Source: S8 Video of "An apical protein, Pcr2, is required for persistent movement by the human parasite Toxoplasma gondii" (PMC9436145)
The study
The authors identify Pcr2, delete its gene, and test what the protein does in the parasite's cycle of entering host cells, multiplying and leaving, and in its movement.

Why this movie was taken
To watch live extracellular parasites after they contact a host cell. Freshly harvested parasites were settled onto a nearly confluent monolayer of host cells (human foreskin fibroblasts or BS-C-1 monkey kidney cells; which one is not stated for each panel) by gentle centrifugation or on ice, then filmed at 37°C. Imaging is label-free DIC in greyscale, with no fluorescence shown. The layout is a 4 x 4 grid of separate recordings, one parasite line per row: WT (parental RHΔhxΔku80), KI (gene replaced by mEmeraldFP-Pcr2), pcr2KO (Pcr2 deleted) and Comp (knockout with mEmeraldFP-Pcr2 put back). Frames are 1 s apart, played at 6 frames/s; no clock is printed. Scale bar 5 µm.

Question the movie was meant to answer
How do parasites of each line move and change shape after touching a host cell, does each one enter, and do the lines differ?

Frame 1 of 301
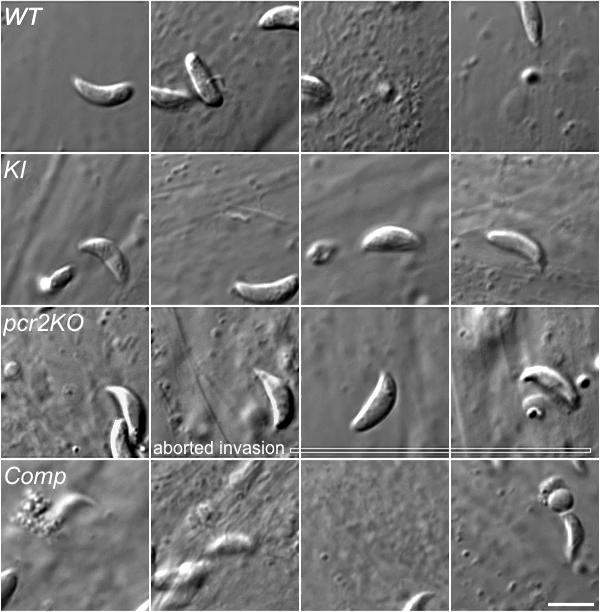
Each panel pairs *Toxoplasma* tachyzoites with the thin, spread cytoplasm of a host cell, whose granules and fibres form the textured background. The tachyzoite is a polarized cell held in a crescent by cortical microtubules and an inner membrane complex. From other work, its apical complex, built around the conoid, is where micronemes release adhesins and rhoptries inject proteins into the host. Actomyosin beneath the parasite membrane pulls the adhesins rearward, so the cell glides. At entry, the same motor is thought to draw it through a ring-like moving junction, which squeezes the body while host membrane folds around it as a vacuole. Deleting Pcr2, an apical complex protein, tests whether these steps still connect: contact, sustained motion, constriction and full entry.

At this moment most parasites appear extracellular. The clearest are smooth, refractile crescents about 6–7 µm long in all four lines, with no convincing constriction marking a junction. The knockouts keep the normal crescent, so losing Pcr2 has not grossly disrupted cell shape. Some parasites are blurred, notably in the complemented line, and probably lie above the focal plane. "Aborted invasion," spanning three knockout panels, is the authors' classification; a single frame cannot yet show motion or failure.

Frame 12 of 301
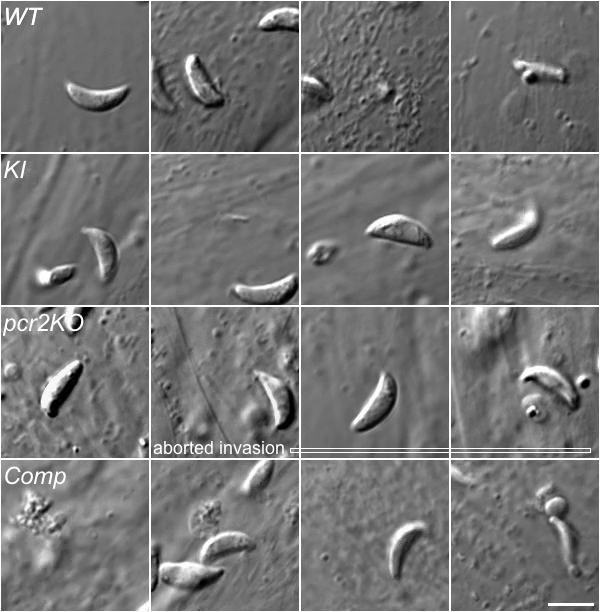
Several parasites are now exploring the host surface in bursts, probably as micronemal adhesins grip it and actomyosin drags them backward. One WT parasite glides in, reaches a small round body and swings sideways across it. A complemented parasite follows a curved path for roughly a body length, while a KI parasite flips and lifts one end out of focus. These turns fit intermittent or uneven attachment along a curved, chiral cell.

The unannotated knockout matters most: two parasites touching end to end sweep across the host within a few seconds, then separate. One moves away and the other stops. Either could have pulled its partner, but pcr2KO parasites evidently can still generate rapid movement, so the motor is not simply absent. The three knockouts marked for aborted invasion barely move, though several WT and KI parasites also stay nearly in place, so pausing alone does not distinguish the lines. No clear constriction or entry has appeared. The sharper parasites in one complemented panel mainly reflect refocusing.

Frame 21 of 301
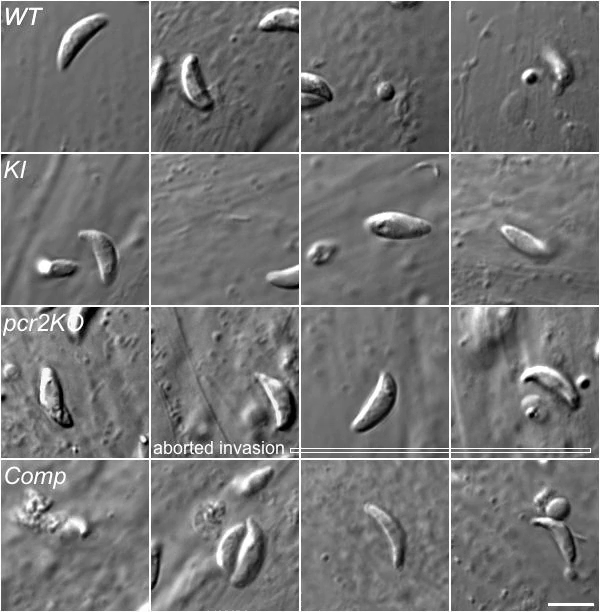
Entry now seems to begin in two lines at almost the same moment. Beside the small round body, a WT parasite has tipped its rear end up out of focus, and over about 3 s a granular, low-contrast segment grows to nearly 2 µm beyond a neck at its lower end. In the unannotated panel, a pcr2KO parasite that had sat still for several seconds swings round within about 3 s, and its lower end becomes a narrower, granular segment of about 2 µm set off by a shoulder. Both look like an apical end gripped by a moving junction; a bent tip would look similar, so the constriction still has to travel along the body.

Pcr2-expressing lines show sustained motility. A WT parasite glides around a tight arc, covering roughly 10 µm in 9 s, as expected when actomyosin drives a curved cell that stays attached. A complemented parasite slides along its neighbour and pivots upright beside it, while a KI parasite rolls about its long axis, turning from crescent to spindle outline. Another KI parasite slips out of view in about 2 s.

The three knockouts marked for aborted invasion remain still, so their failure has not yet been seen.

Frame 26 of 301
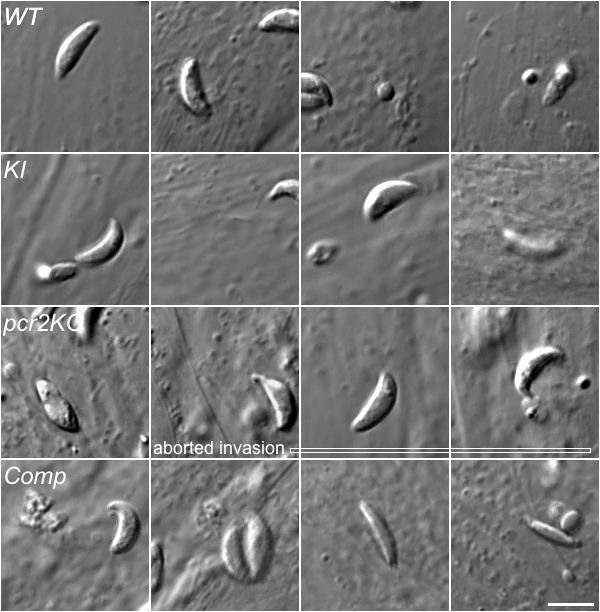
Both early candidates pass the key test: the constriction travels along the body. In the unannotated pcr2KO parasite the part outside shrinks from about 5 to 2.5 µm in 6 s, roughly 0.4 µm/s, while the granular front widens and grows and the shoulder moves toward the rear. This knockout is going in at a normal pace, so Pcr2 is not needed to form a junction or begin pulling. The WT parasite by the round body is further along: its front is about 4 µm long, and only a bright, raised rear cap of some 1.6 µm remains.

One knockout marked for aborted invasion, still until now, first pivots, then within about 1 s swings to a new orientation that brings its narrow end against nearby debris. Actomyosin is probably pulling, with a grip suddenly engaging or slipping. The other two marked knockouts hardly move.

Pcr2-expressing parasites elsewhere keep turning along curves: a complemented parasite leaves debris and arcs away over 5 s, and a KI parasite flips from spindle to crescent within 1 s. The fading of another KI parasite is partly refocusing.

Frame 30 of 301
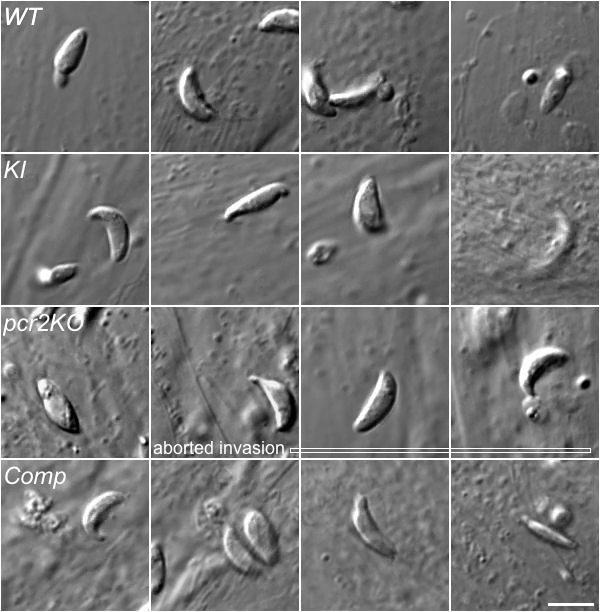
Actomyosin pulling is now carrying a second WT parasite inward while the first nears the end. The new one had been resting on the host; within about 3 s its lower end becomes a rounded segment about 1.5 µm long behind a sharp neck, and the thicker body behind it shortens and broadens. In the WT parasite beside the round body, only about 1 µm of rear cap is left outside.

The unannotated knockout, which had entered quickly, is slowing. Its part outside falls only from about 2.5 to 1.9 µm in 4 s, less than half its earlier rate. The motor may be faltering, or a bulky part of the cell may be resisting passage through the junction; the movie cannot separate these. The marked knockouts stay still.

A complemented parasite that had been gliding upper end first now shows a slight shoulder about 1 µm behind that end, possibly a new junction. Elsewhere, a WT parasite shoots out from beside its neighbour, covering about 6 µm in 2 s. One KI parasite flips upright within 1 s and holds there, perhaps newly anchored.

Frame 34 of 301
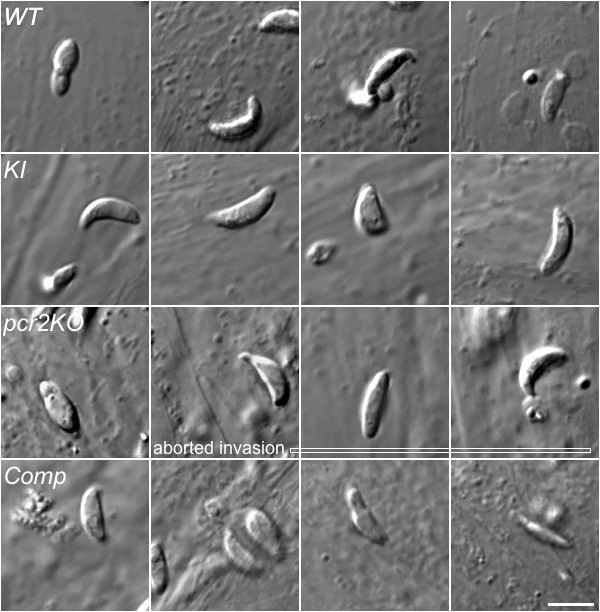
The WT parasite with the sharp neck is moving through its constriction. Over 4 s the front segment lengthens from about 1.6 to 2.4 µm and the rear shortens to match, while the neck stays nearly fixed relative to the host. That is the behaviour of a moving junction anchored in the host cell, with actomyosin probably drawing the parasite through it at 0.2–0.3 µm/s. The first WT invader has only about 0.5 µm of rear cap left.

The unannotated knockout contrasts with them: its rear cap stays near 1.7 µm, a loss of only about 0.2 µm in 4 s. It has nearly stopped with most of its body inside.

A complemented parasite's shoulder has become a true waist, with about 2.3 µm of the leading end beyond it, so entry has probably started there. One knockout marked for aborted invasion slides about 2.5 µm with its narrow tip in front; another rolls or swings to a straighter outline within 1 s. The fourth-panel knockout stays put.

A WT parasite glides about 5 µm along its arc, then pauses sharply bent. Another flips one end upward within 1 s, and a KI parasite rolls from spindle to crescent.

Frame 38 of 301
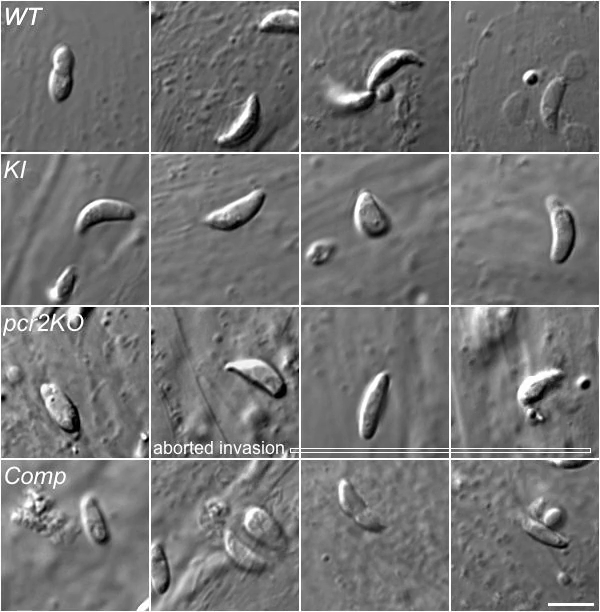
The first WT invader has finished: its bright rear cap disappears about 18 s after its neck appeared, leaving a flat, low-contrast outline beneath the host surface. The second WT parasite is a little more than halfway through. Its front is now longer than 3 µm, its rear has shrunk to about 2.8 µm, and the neck stays nearly fixed, as continuous pulling against an anchored junction predicts.

The complemented parasite's waist has travelled along the body. The leading, refractile segment grows from about 2.3 to over 3.5 µm as the granular rear shortens, so restored Pcr2 supports passage through the junction. A KI parasite shows a faint, narrow tip beyond a waist; entry may be starting, but refocusing could mimic this.

The unannotated knockout still carries a rear cap of about 1.5 µm and barely advances. The fourth-panel knockout swings over within 1 s and a second later looks shorter and broader beside the debris; no neck is visible. The second-panel knockout keeps sliding and broadens as it rolls, while the third stays put.

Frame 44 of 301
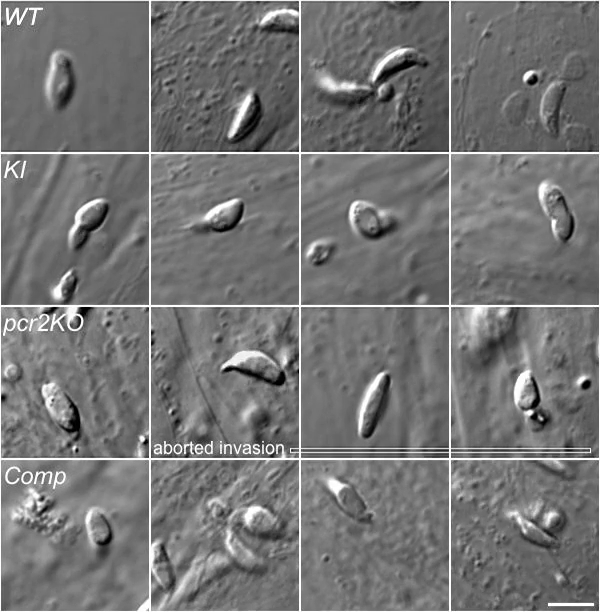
The KI line now shows that mEmeraldFP-Pcr2 supports invasion. The KI parasite with the faint tip is clearly entering: its front segment grows from about 1 to 4 µm while the rear shortens and the neck stays near its original place. A second KI crescent forms a sharp neck within about 2–3 s, its front reaching roughly 2.5 µm. Another shortens as its front becomes a flattened, low-contrast extension. The teardrop-shaped one has shrunk steadily and now shows a front segment emerging from beneath its side, so a shortening teardrop can be a parasite entering with its front hidden.

The WT parasite's rear cap shrinks to a slight shoulder, and the complemented parasite keeps only a dark nub about 1 µm long, so both are almost inside.

The fourth-panel knockout shortens from about 7 to 4 µm, broadens and then holds, blunt against its debris and sharply focused. Partial entry with the front hidden under the debris is probable, because an upright parasite would blur, but no neck is seen. The unannotated knockout keeps its rear cap. The second-panel knockout flips into an arched crescent with its narrow end leading.

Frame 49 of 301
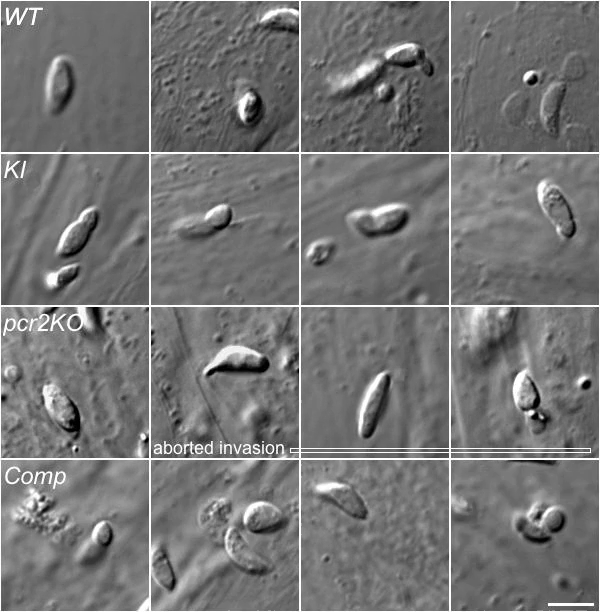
Sustained pulling through a fixed junction is now carrying most of the Pcr2-expressing parasites inside. In the first KI parasite with a sharp neck, the front segment grows from about 3 to 5 µm and the rear shrinks to a small cap, roughly 0.4 µm/s, with the neck nearly stationary on the host. The other three KI parasites advance too: one has only a short rear cap left, another drives a low-contrast front beneath a rounding rear, and the teardrop tips down as its side segment lengthens to about 4 µm.

A complemented parasite shrinks to a rounded cap beside a faint front segment, and the earlier complemented invader has lost its rear nub, about 16 s after its shoulder formed, and swings round with a smooth outline. Restored Pcr2 therefore supports complete passage. A third WT parasite contracts within about 5 s to a compact rear with a faint front beside it, and a fourth pushes a small segment beyond a new neck. The second WT invader has lost its shoulder.

The second-panel knockout glides about 2 µm, narrow end first. The fourth holds its short form, the third is still, and the unannotated knockout's rear cap is only now fading.

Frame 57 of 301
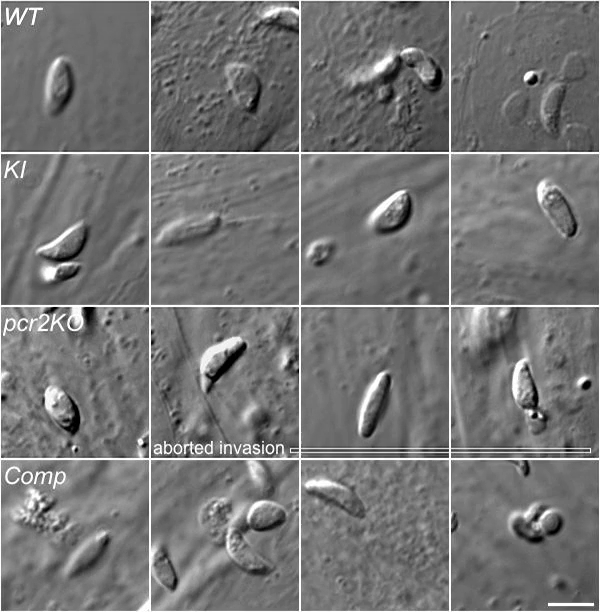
Actomyosin pulling now carries several Pcr2-expressing parasites through to the end of entry. In the remaining KI parasites the rear cap shrinks and disappears, leaving one smooth outline; the flattest goes from a rounded cap to a small knob in about 5 s, then loses it. A complemented parasite does the same. One WT rear cap also flattens into a low-contrast body, while another WT parasite bends as more of it passes its neck. Vacuole sealing itself cannot be seen.

The unannotated knockout's rear notch has also gone, leaving a smooth oval, so it has probably completed entry. It took over 30 s, about twice as long as the WT invaders, because its last 2 µm crept in. Loss of Pcr2 slows penetration here without blocking it.

The second-panel knockout shows the first sharp neck among those marked for aborted invasion. It swings within about 2 s, and its narrow end becomes a pointed segment about 2 µm long that barely grows over the next 3 s. The fourth-panel knockout suddenly relengthens from about 4 toward 5.5 µm in 2 s beside its debris, as if a partly entered end were slipping back out; the third stays still.

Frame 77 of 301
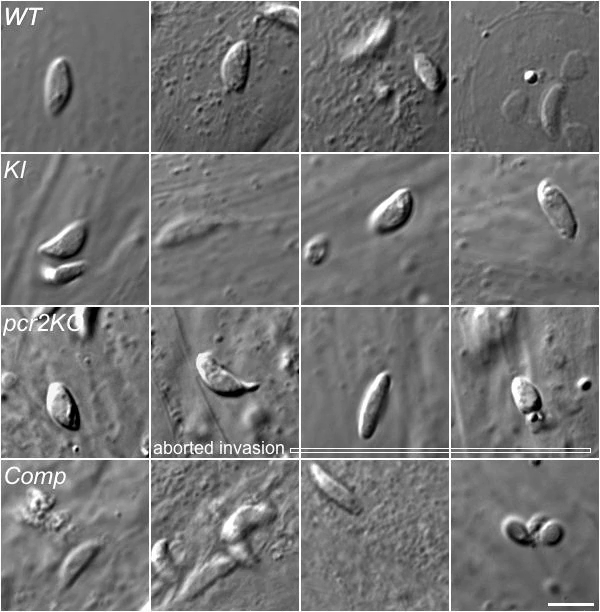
The knockout that formed a junction now fails to pass through it, a clear aborted invasion. In the second-panel pcr2KO parasite, the pointed front segment stays about 2 µm long behind its neck for about 14 s in all, whereas WT and KI parasites advanced steadily. The neck then smooths out and the body arches, before the parasite swings round and moves its narrow end several micrometres away from the entry site. The junction has probably opened or lost its anchorage; force is still produced, but not sustained as inward pulling. In other work, parasites lacking actomyosin components also stall after a normal start and are sometimes pushed back out (PMC6893294).

The fourth-panel knockout stays near 6 µm for over 10 s, then shortens again to about 4 µm within 5 s, broad, blunt and in focus beside its debris. A second partial entry with a hidden front is probable, though no neck is visible. The third stays still.

With Pcr2 present, the bent WT parasite loses its neck, consistent with completed entry. Another flattened WT parasite rotates into a smooth spindle, perhaps the post-entry twisting that helps seal vacuoles in other work. A complemented parasite extends a front lobe as its rear oval shrinks, probably entering more slowly.

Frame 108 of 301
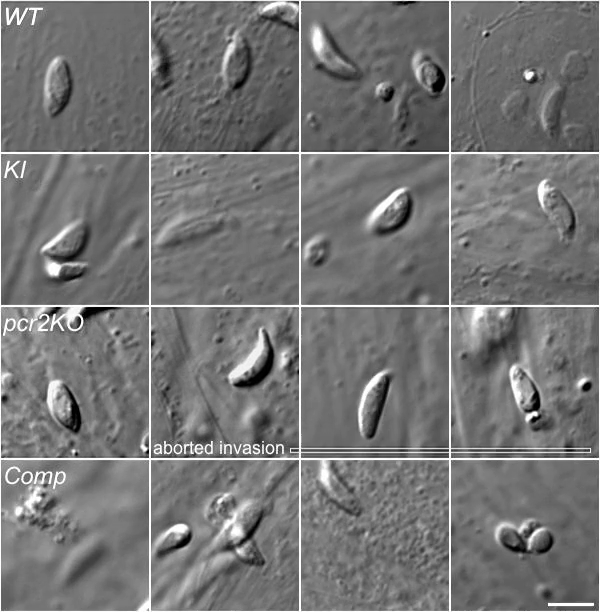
Losing its grip on the junction does not stop the second-panel pcr2KO parasite's motor. It pauses, pivots, then slides roughly 4 µm within about 6 s, narrow end leading. A thin strand stretches from its rear toward the former position, and the body slips back about 1 µm as the strand disappears. The strand is probably a membrane tether pulled from host or parasite; recoil could explain the slip. The parasite then rests as an extracellular crescent with no neck, confirming that invasion was abandoned.

The fourth-panel knockout creeps from about 4 to nearly 6 µm over some 20 s, then shortens to about 5 µm within 4 s, always sharply focused and blunt against its debris. A front end slipping out and being pulled partly back in would look like this, though no neck proves it. The third-panel knockout, still for most of this interval, starts to roll and a faint tip appears at its upper end.

The WT and KI parasites judged to have entered mostly hold position and shape, as expected once enclosed. A separate WT crescent pivots across the host, and a complemented parasite glides in beside its cluster, then stops. Neither shows an entry neck, though refocusing limits the view of the WT crescent.

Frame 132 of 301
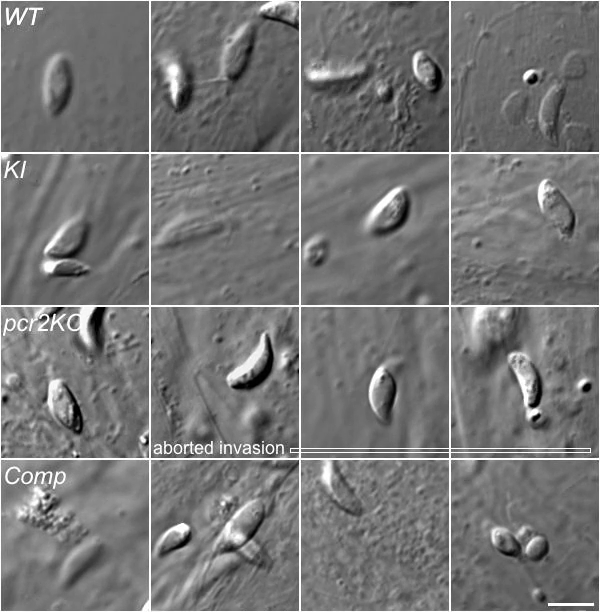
A second knockout now forms a junction and stalls in it. Over about 3 s the third-panel pcr2KO parasite narrows at its upper end and pushes out a faint, low-contrast front segment about 2.5 µm long, bent away from the body at a sharp neck. The visible body shortens from about 7.4 to 6.2 µm and broadens to match, the same pattern shown by a KI parasite as it entered. The front then stops growing and even shrinks slightly for about 20 s, so the initial pull is not sustained.

The fourth-panel knockout lengthens further, to roughly 6.5 µm, and curves as its far end moves away from the debris, regaining a crescent shape. If its front was caught in the host, it has now come free. The second-panel knockout remains an arched crescent, with no second attempt visible.

Parasites that entered sit quietly; the KI parasites judged internalized barely change. A WT crescent sweeps round in place within about 20 s without a neck, as if one end grips while actomyosin turns the rest. Another WT parasite glides in beside one that appears internalized, and a thin strand, perhaps a membrane tether, runs between them.

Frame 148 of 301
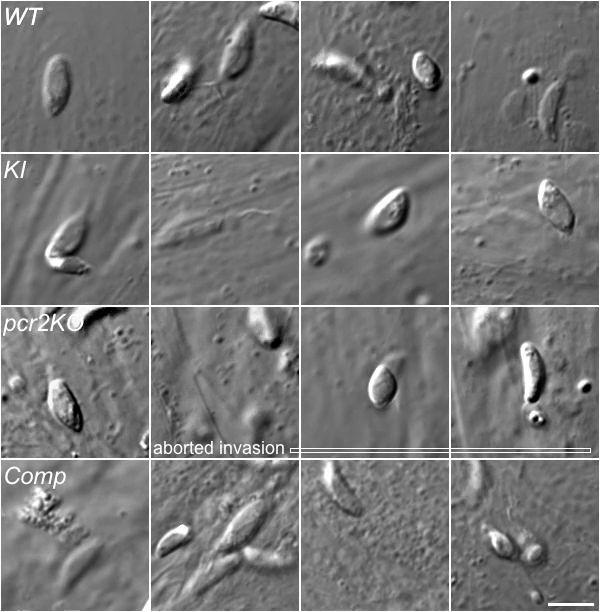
The third-panel knockout pulls a little further in and then stalls again. Within about 4 s its faint front segment widens and extends to about 2.8 µm, while the body outside shortens from about 6.3 to under 5 µm and becomes a broad oval. For the next 10 s or more neither part changes much. Motor force is evidently available in bursts without Pcr2, but does not carry the parasite through the junction.

The second-panel knockout returns to gliding rather than to invasion. Its arched crescent holds until about 5–8 s before this frame, then swings upright and travels roughly 4 µm, ending tilted out of focus with no neck. The fourth-panel knockout straightens and pulls clear of its debris, so the contact no longer holds it.

Pcr2-expressing parasites outside also move: a WT crescent keeps pivoting, another WT tilts while its strand persists, and a complemented parasite tips down or slides into view within 3 s. Beside a quiet, internalized KI parasite, a sinuous thread lengthens to about 4 µm over several seconds, possibly a host mitochondrion or membrane tubule.

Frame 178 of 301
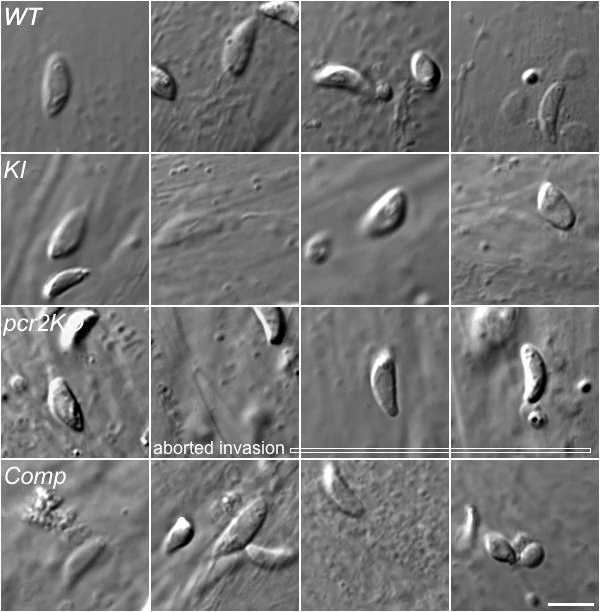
The third-panel pcr2KO parasite now aborts its invasion. Its front segment shortens over several seconds, then vanishes within about 3 s while the body outside lengthens from about 4 to 7 µm, so the parasite returns to a full extracellular crescent with no neck. The front disappears just as the body regains its length, which is withdrawal through the junction rather than tipping. It had held about 2.5 µm of its front inside for nearly 50 s. Host membrane tension may have pushed it out once pulling lapsed, but nothing here reports that. The free parasite later raises its upper end, which blurs and brightens.

The second-panel knockout settles from its tilt into a sharp crescent without re-engaging, and the fourth bends slightly and stays outside.

Pcr2-expressing parasites still outside also keep moving. A KI parasite detaches from the end of its internalized neighbour, then flips into a crescent. A complemented parasite arcs in beside its cluster and tips up, and a WT parasite slides off about 2–3 µm as its strand fades, probably as a tether breaks. Internalized parasites remain quiet.

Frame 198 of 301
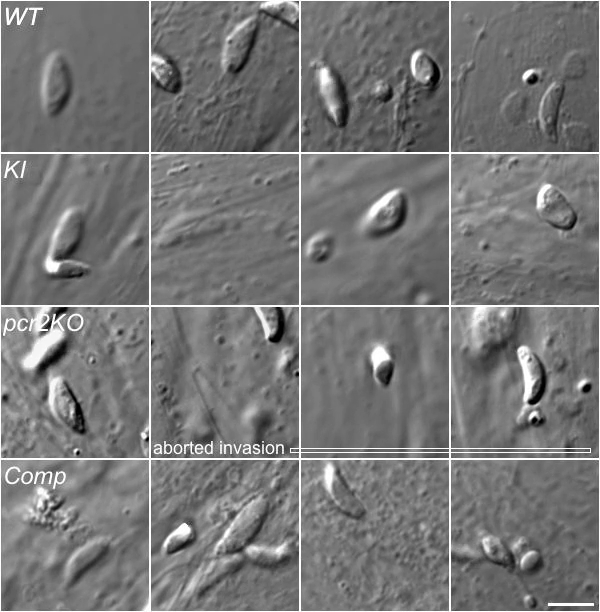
The third-panel pcr2KO parasite loses its long crescent shape again, but this time without entering. It stays about 7 µm long for some 10 s, then becomes a teardrop of about 4.5 µm within 3 s, its lower end drawing in while its upper end turns into a bright, blurred mass above the focal plane. No faint front segment appears beyond a neck, as it did during the attempt that failed. The parasite has probably tipped upright on its lower end, so after losing its junction it still grips and turns but does not re-engage. The second and fourth knockouts stay outside and barely move, while the unannotated knockout's companion pivots and slides about 4 µm.

Motile Pcr2-expressing parasites reorient similarly: the WT crescent swings into an upright spindle within about 4 s, and a complemented parasite pivots down against its cluster. The extracellular KI parasite re-contacts its internalized neighbour, lifts one end and narrows, but shows no proven junction. Internalized parasites remain quiet.

